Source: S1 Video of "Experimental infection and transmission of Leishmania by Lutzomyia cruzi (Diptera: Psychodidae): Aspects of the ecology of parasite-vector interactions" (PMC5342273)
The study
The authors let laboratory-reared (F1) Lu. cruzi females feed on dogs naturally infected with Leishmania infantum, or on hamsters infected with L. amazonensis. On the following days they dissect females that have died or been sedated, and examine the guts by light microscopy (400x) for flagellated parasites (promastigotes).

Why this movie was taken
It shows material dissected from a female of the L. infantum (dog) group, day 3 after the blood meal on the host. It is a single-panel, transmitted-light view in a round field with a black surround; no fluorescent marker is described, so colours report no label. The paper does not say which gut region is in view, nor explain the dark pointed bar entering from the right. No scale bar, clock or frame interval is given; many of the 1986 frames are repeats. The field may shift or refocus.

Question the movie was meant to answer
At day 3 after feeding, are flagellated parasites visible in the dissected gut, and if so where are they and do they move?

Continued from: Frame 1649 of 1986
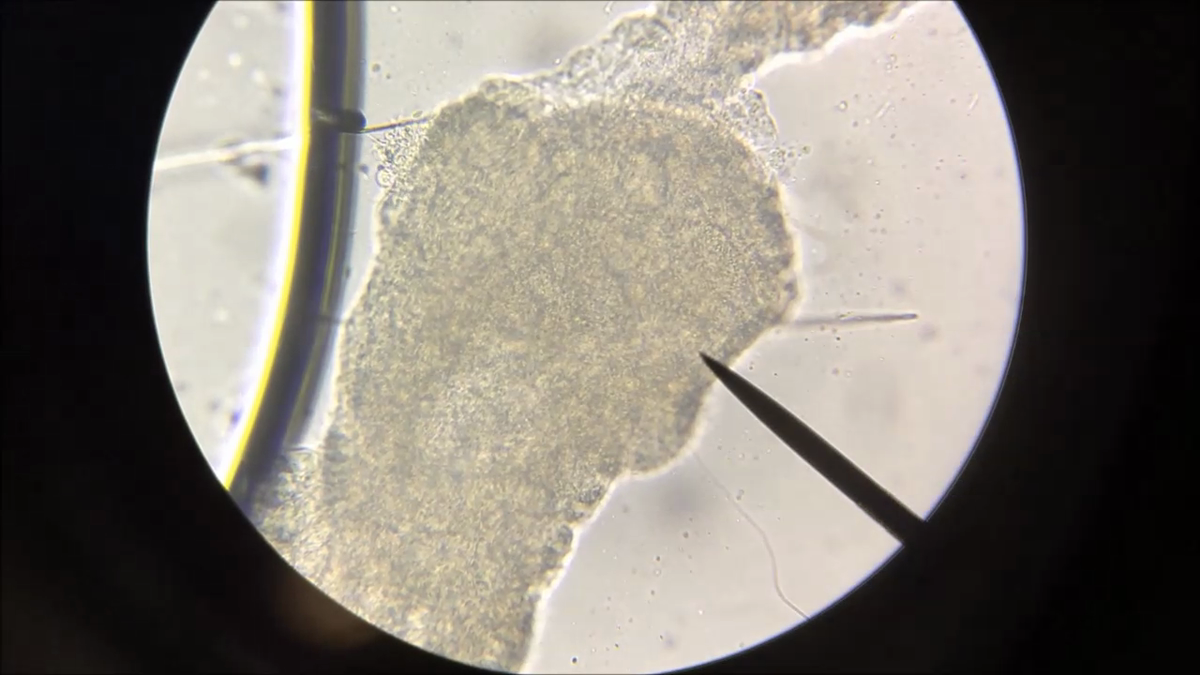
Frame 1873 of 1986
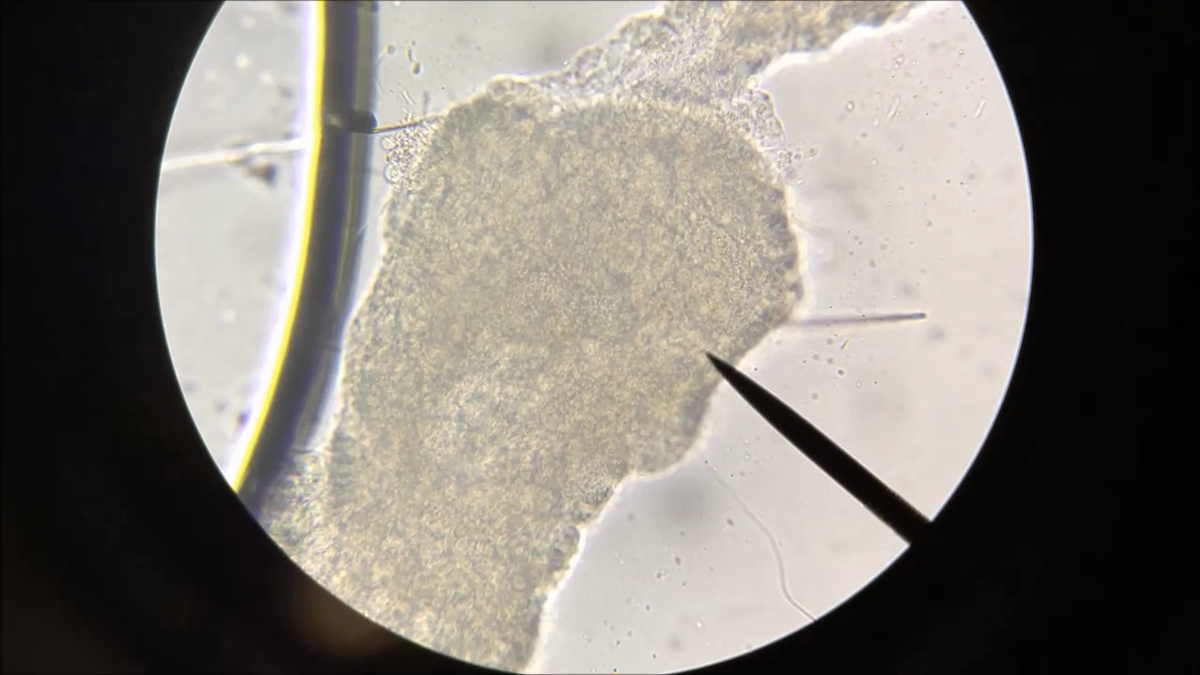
Promastigotes become plentiful again in the fluid beside the gut's upper corner. A short, dark body rises from the corner, moves out above the bristle and turns over repeatedly, crosswise, steep and crosswise again; a second joins it later and the two swing about each other. They may be a dividing or joined pair, but could also have met by chance. Slender pale bodies meanwhile stand on the bristle, sway and are replaced, and by the end several are there at once, with others in the shrinking space below. The bristle and a round grain stay in place, so the cells move themselves, although no flagellum is resolved.

Beyond the rounded end, the rod passes under the spike and reappears on its other side, tilted and still drifting with the grains; it had not lodged there. Near the far edge, slim bodies hold the same tilt, as immobile parasites or debris would. The gut neither contracts nor empties. Its fine grain is continually rearranged while the rim holds, so parasites inside are likely, though none is resolved singly.

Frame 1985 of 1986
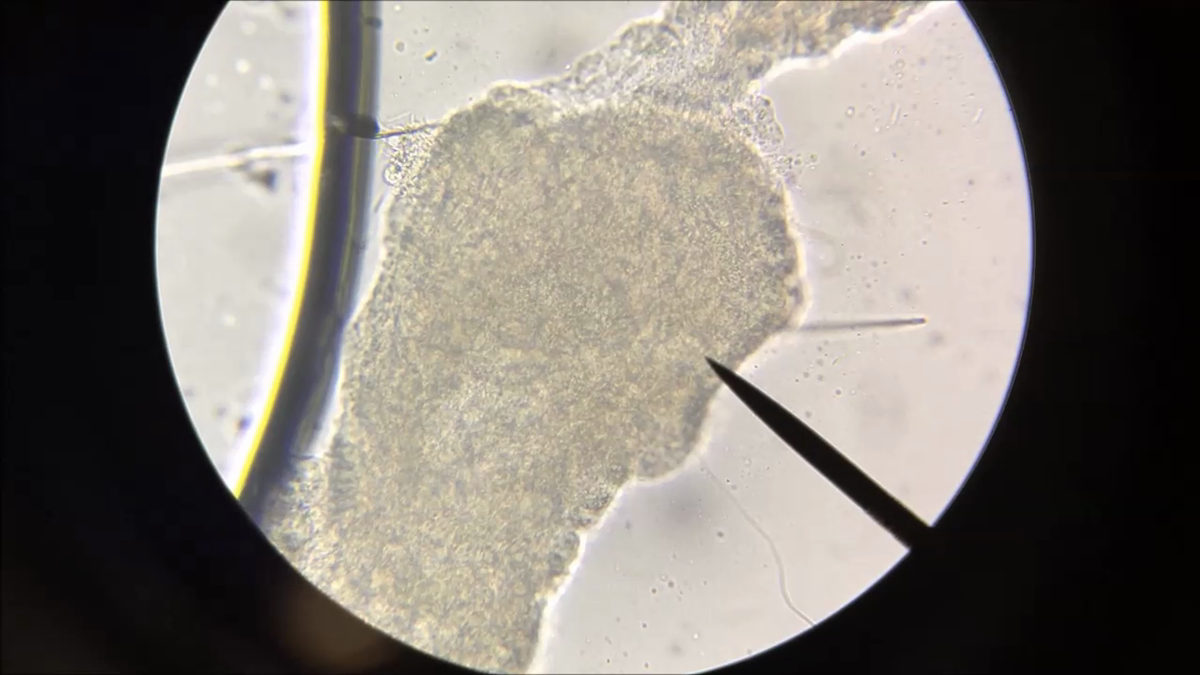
Promastigotes remain active beside the gut's upper corner to the end. Early in the interval several slender bodies stand above the bristle, and a dark one leaves them and swims out of view through the fluid; others stay by the bristle's outer end and sway about one end before thinning out. One short, dark body turns over and over above the bristle without going far. Slender bodies still lie in the narrow space below, now only about a third of its first width because the curved edge has advanced. Near the far edge, the slim bodies keep their place and tilt, as immobile parasites or debris would.

The gut neither contracts nor empties. Its interior shows fine, crossing streaks that are rearranged from moment to moment while the rim stays the same, as packed, moving promastigotes would produce; slow settling or a drifting focal depth in thick contents remain possible.

Overall, this day-3 preparation contains living, swimming promastigotes, best shown by the bodies leaving the upper corner, and very probably more inside the mass. Nothing here shows attachment to epithelium, migration to the foregut or ability to transmit.

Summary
In related sand flies, *Leishmania* amastigotes from a blood meal become dividing, flagellated promastigotes, which around 48–72 hours become long forms that leave the peritrophic matrix (PMC2935393) and must attach in the midgut before defecation. In this day-3 preparation living promastigotes swim from the first frames. Slender bodies come out of a loose clump at the gut's upper corner, pivot around the bristle, and travel off through the fluid: down the narrow space (393–449, 557–589, 733–757) or away from the gut (1085–1109, 1381–1397, 1577–1617). The tracked cells cover one to two or more body lengths while grains beside them barely move. One shows a fine thread ahead of its body, probably the flagellum (701–713). The fringe at the corner thins and refills but is never gone for long. Elsewhere only a slow current acts: a straight rod drifts with round grains past the spike (213–1741), and slim bodies near the far edge do not move. The gut neither contracts nor empties, yet its fine interior grain loses about half its resemblance to itself within 80 frames while the rim keeps about 95%. The narrow space shrinks to a third of its width, mainly because the curved edge, probably a bubble or drying front, creeps inward. With no frame interval or scale known, speeds cannot be given in real units.

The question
Yes. Flagellate-like parasites are visible at day 3 and they move. The clearest are in the fluid at the gut's upper corner and in the narrow space beside it, where they emerge from a torn or open edge, so they probably spilled at dissection. Bending, turning and directed travel beside fixed bristle, round cell and grains show that they drive themselves. Inside the mass no single parasite is resolved, but the fine texture is constantly rearranged behind a steady rim. In the paper's day-5 *L. amazonensis* movie, a lumen visibly full of promastigotes changes in the same way, faster, while its epithelium stays fixed. Parasites inside are therefore probable; settling or focus drift in thick contents is the alternative. Species identity rests on the authors' label, there is no uninfected control, and attachment and transmission cannot be judged.

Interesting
1. Promastigotes pivot about one end at the upper corner before leaving (221–297, 513–609, 789–829). They may be held by their flagella, entangled, or squeezed out through a tear. Confidence is high that they move, low on attachment. High-speed phase contrast at higher magnification, then electron microscopy of gently opened guts, would test this.

2. Candidates differ in behaviour: those at the corner swim, while the rod beyond the rounded end only drifts and slim bodies near the far edge stay still (213–1985). The still ones could be dead, stuck to glass or debris. Confidence is low. Giemsa staining to find nucleus and kinetoplast, with a viability dye before fixation, would separate these.

3. The interior texture turns over across most of the mass but not at its rim, throughout the movie. A lumen packed with slowly stirring promastigotes is the likeliest cause, at moderate confidence. Focal stacks at fixed focus, the same view after immobilising the parasites, and guts of flies fed on uninfected dogs would test it.

